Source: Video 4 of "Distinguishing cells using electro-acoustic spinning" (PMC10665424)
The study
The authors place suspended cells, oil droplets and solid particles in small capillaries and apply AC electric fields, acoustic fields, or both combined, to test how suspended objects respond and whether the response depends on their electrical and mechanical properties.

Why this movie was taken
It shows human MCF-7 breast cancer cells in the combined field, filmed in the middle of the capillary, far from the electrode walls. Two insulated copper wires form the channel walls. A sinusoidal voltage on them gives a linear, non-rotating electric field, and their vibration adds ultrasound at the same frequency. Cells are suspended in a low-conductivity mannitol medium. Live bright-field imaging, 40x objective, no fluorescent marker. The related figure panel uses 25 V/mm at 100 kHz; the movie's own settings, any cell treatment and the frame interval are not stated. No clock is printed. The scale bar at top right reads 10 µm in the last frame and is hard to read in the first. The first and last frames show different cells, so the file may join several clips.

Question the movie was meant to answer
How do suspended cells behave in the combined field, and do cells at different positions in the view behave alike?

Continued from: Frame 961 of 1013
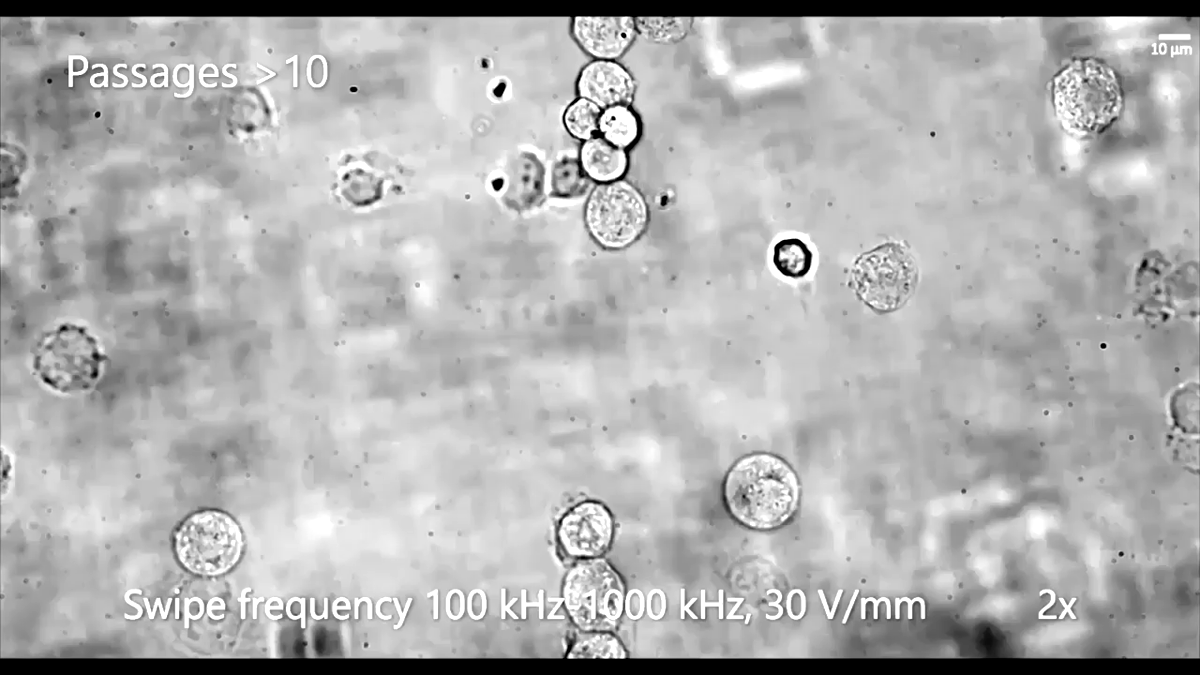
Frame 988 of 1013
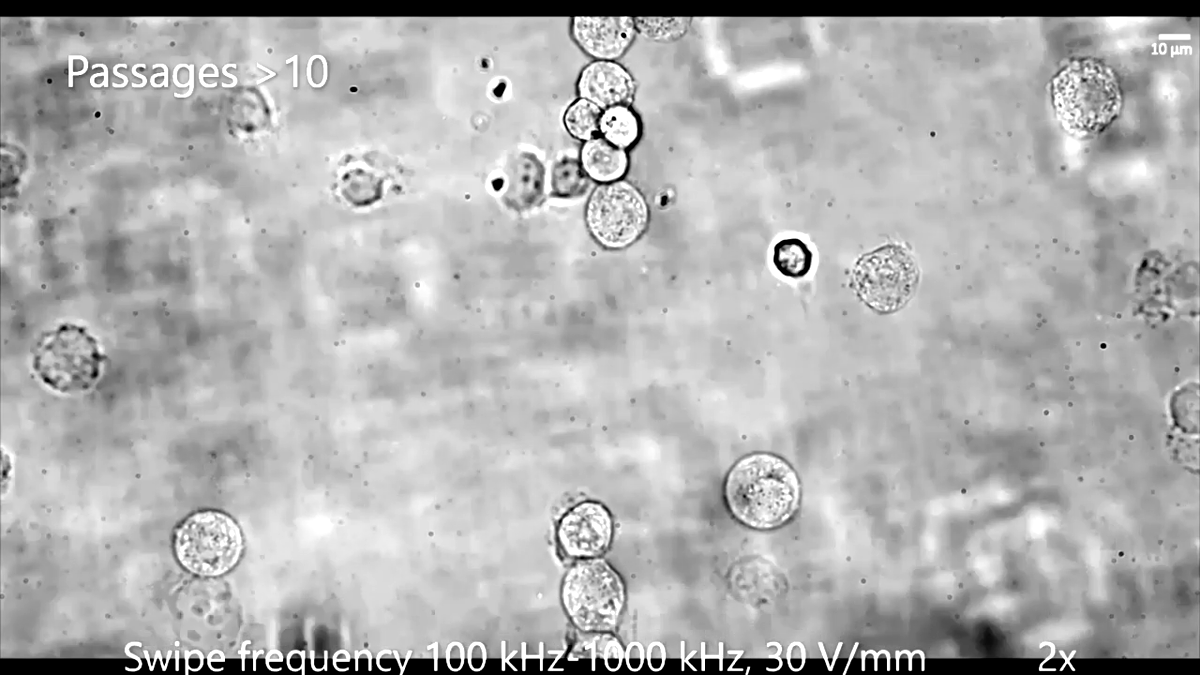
The MCF-7 suspension remains almost motionless. The large free cell keeps its inclusion at the same angle, and the irregular right-hand cell creeps downward by less than a micron without a clear turn. The lower-left cell alone still edges clockwise, by about 5°, continuing its slowing turn. Any remaining torque or streaming is therefore very weak and uneven, and the movie does not show whether the field is off or the sweep has reached an ineffective frequency.

The lower chain's second cell, previously hidden behind the caption, is oval, about a quarter longer along the chain than across it, and touches a neighbour at each end. The isolated large cell is nearly round. Electrical stretching strengthened by neighbouring dipoles could explain this, and would imply that some field persists. Adhesion, slow recovery from earlier stretching or the cell's own shape are equally possible, because its earlier outline was obscured. Both chains keep their contacts, and no cell visibly swells or releases material.

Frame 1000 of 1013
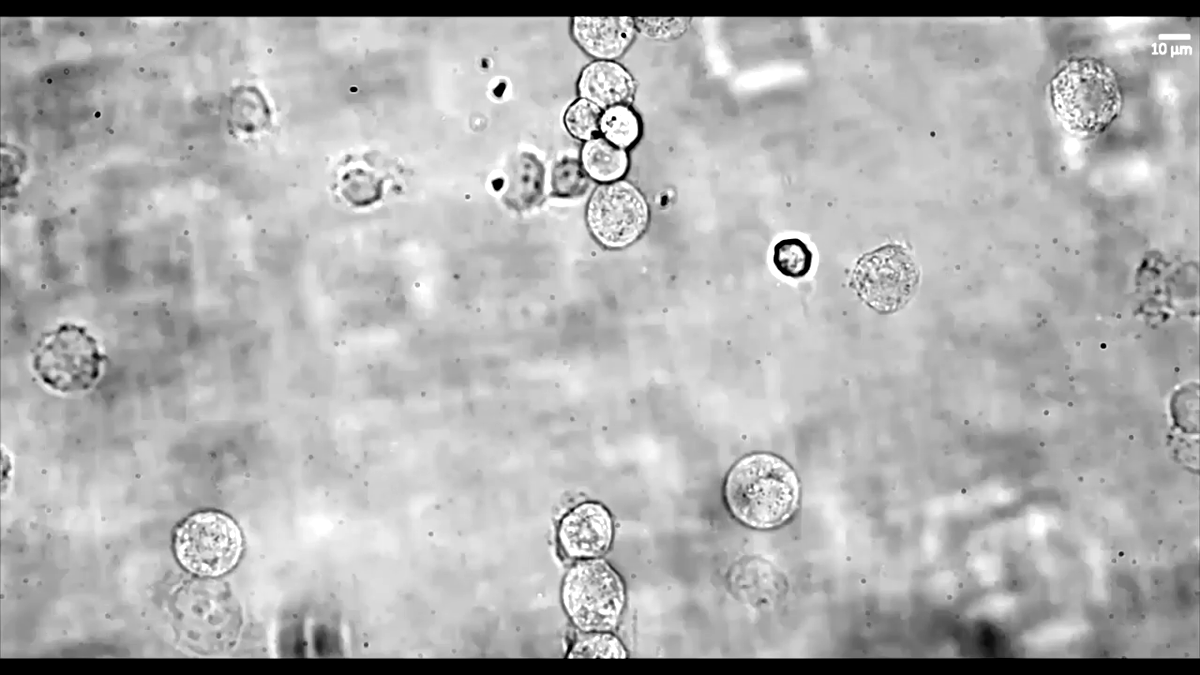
The MCF-7 suspension did not visibly change. The large free cell's inclusion and the right-hand cell's irregular edge hold their positions, and even that cell's slow downward creep is no longer measurable. The lower-left cell moves by at most 2–3°, consistent with its slow clockwise creep but near the limit of detection. Any remaining torque or flow is therefore close to what this short interval can reveal. As the captions leave, they give no sign of whether the field is off or the sweep is at an ineffective frequency.

With the caption gone, the third cell of the lower chain shows its rounded upper edge against the oval second cell, supporting an end-to-end contact. The second cell stays oval without relaxing, which fits lasting stretch or its own shape equally well. Both chains stay intact, but in still fluid this does not show that dipole attraction continues. No cell visibly swells or releases material, so permeabilisation remains unproven.

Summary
Each MCF-7 cell is a conductive cytoplasm inside a thin insulating membrane, so an AC field polarises it, while ultrasound acts through its density and compressibility and can drive streaming. In the first clip (frames 91–388; captions 100 kHz, 20 V/mm, passages 3–10), two isolated round cells spin clockwise nearly in place as whole bodies, the lower one about 1.5 times faster. From frame 391 a denser population appears (captions: 100–1000 kHz sweep, 30 V/mm, passages >10). All tracked in-focus single cells spin clockwise at 3–6° per frame, then speed up together at about frame 474. From about 600, free cells drift, a doublet separates after turning well over 90°, and cells pair and join upright chains, losing their own spin on contact (607, 665). At about 751 spin and drift fall together in well-separated cells. By 928–1000 only the lower-left cell clearly creeps round, with chains intact. Shared steps in speed point to the drive, probably the swept frequency. Smooth interiors during fast spin and granular ones during slow spin are largely motion smear, not damage.

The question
Partly answered. Suspended cells spin, drift, pair and form chains. Across the view, tracked free cells share one sense of rotation and mostly change speed at the same moments, yet rates differ two- to three-fold, without a simple order by size. A few cells depart from this: the lone and upper cells slow while others speed up (599–629). Chained cells stop spinning, and blurred cells do not turn, probably because they are at a wall or another depth. Position is thus confounded with depth, contacts and cell properties. In the paper's companion movies, oil droplets in an electric field without sound stay in upright strings without turning, and an oil droplet in sound alone spins at some frequencies. By analogy, chaining is probably electrical, and the torque probably needs the acoustic part. No cell-only controls or frequency readout are shown, and voltage and passage also differ between clips, so they cannot be compared fairly.

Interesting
1. The large free cell stays oval near the chain axis while its interior spins (633–745), then is nearly round by 841. The upper chain's end cell lengthens to about 1.2:1 near 750 and relaxes slowly to 1.1:1, but the lower chain's second cell is still about 1.25:1 at the end. This could be electrical stretching followed by uneven cortical recoil. Confidence is moderate for the large cell and low for the others, because tilt also changes outlines. Switching the field on and off at fixed focus, with and without an actomyosin inhibitor, would test it.

2. Cells lose their spin when they join a partner, but the lone cell stops at about 614 without a visible sharp partner while others speed up. Dipole alignment or contact drag could explain the first; a hidden neighbour, a change of depth or membrane permeabilisation could explain the second. Confidence is moderate that contact arrests spin and low for permeabilisation. Imaging through depth with propidium iodide and calcein would distinguish these.

3. Two small cells sit side by side within the upper chain (745–1000), where dipoles aligned along the chain should repel. They entered the view already packed this way, so cadherin adhesion, acoustic attraction or trapping by neighbours might hold them. Confidence is low. Chelating calcium or blocking E-cadherin, and separating the fields, would test this.

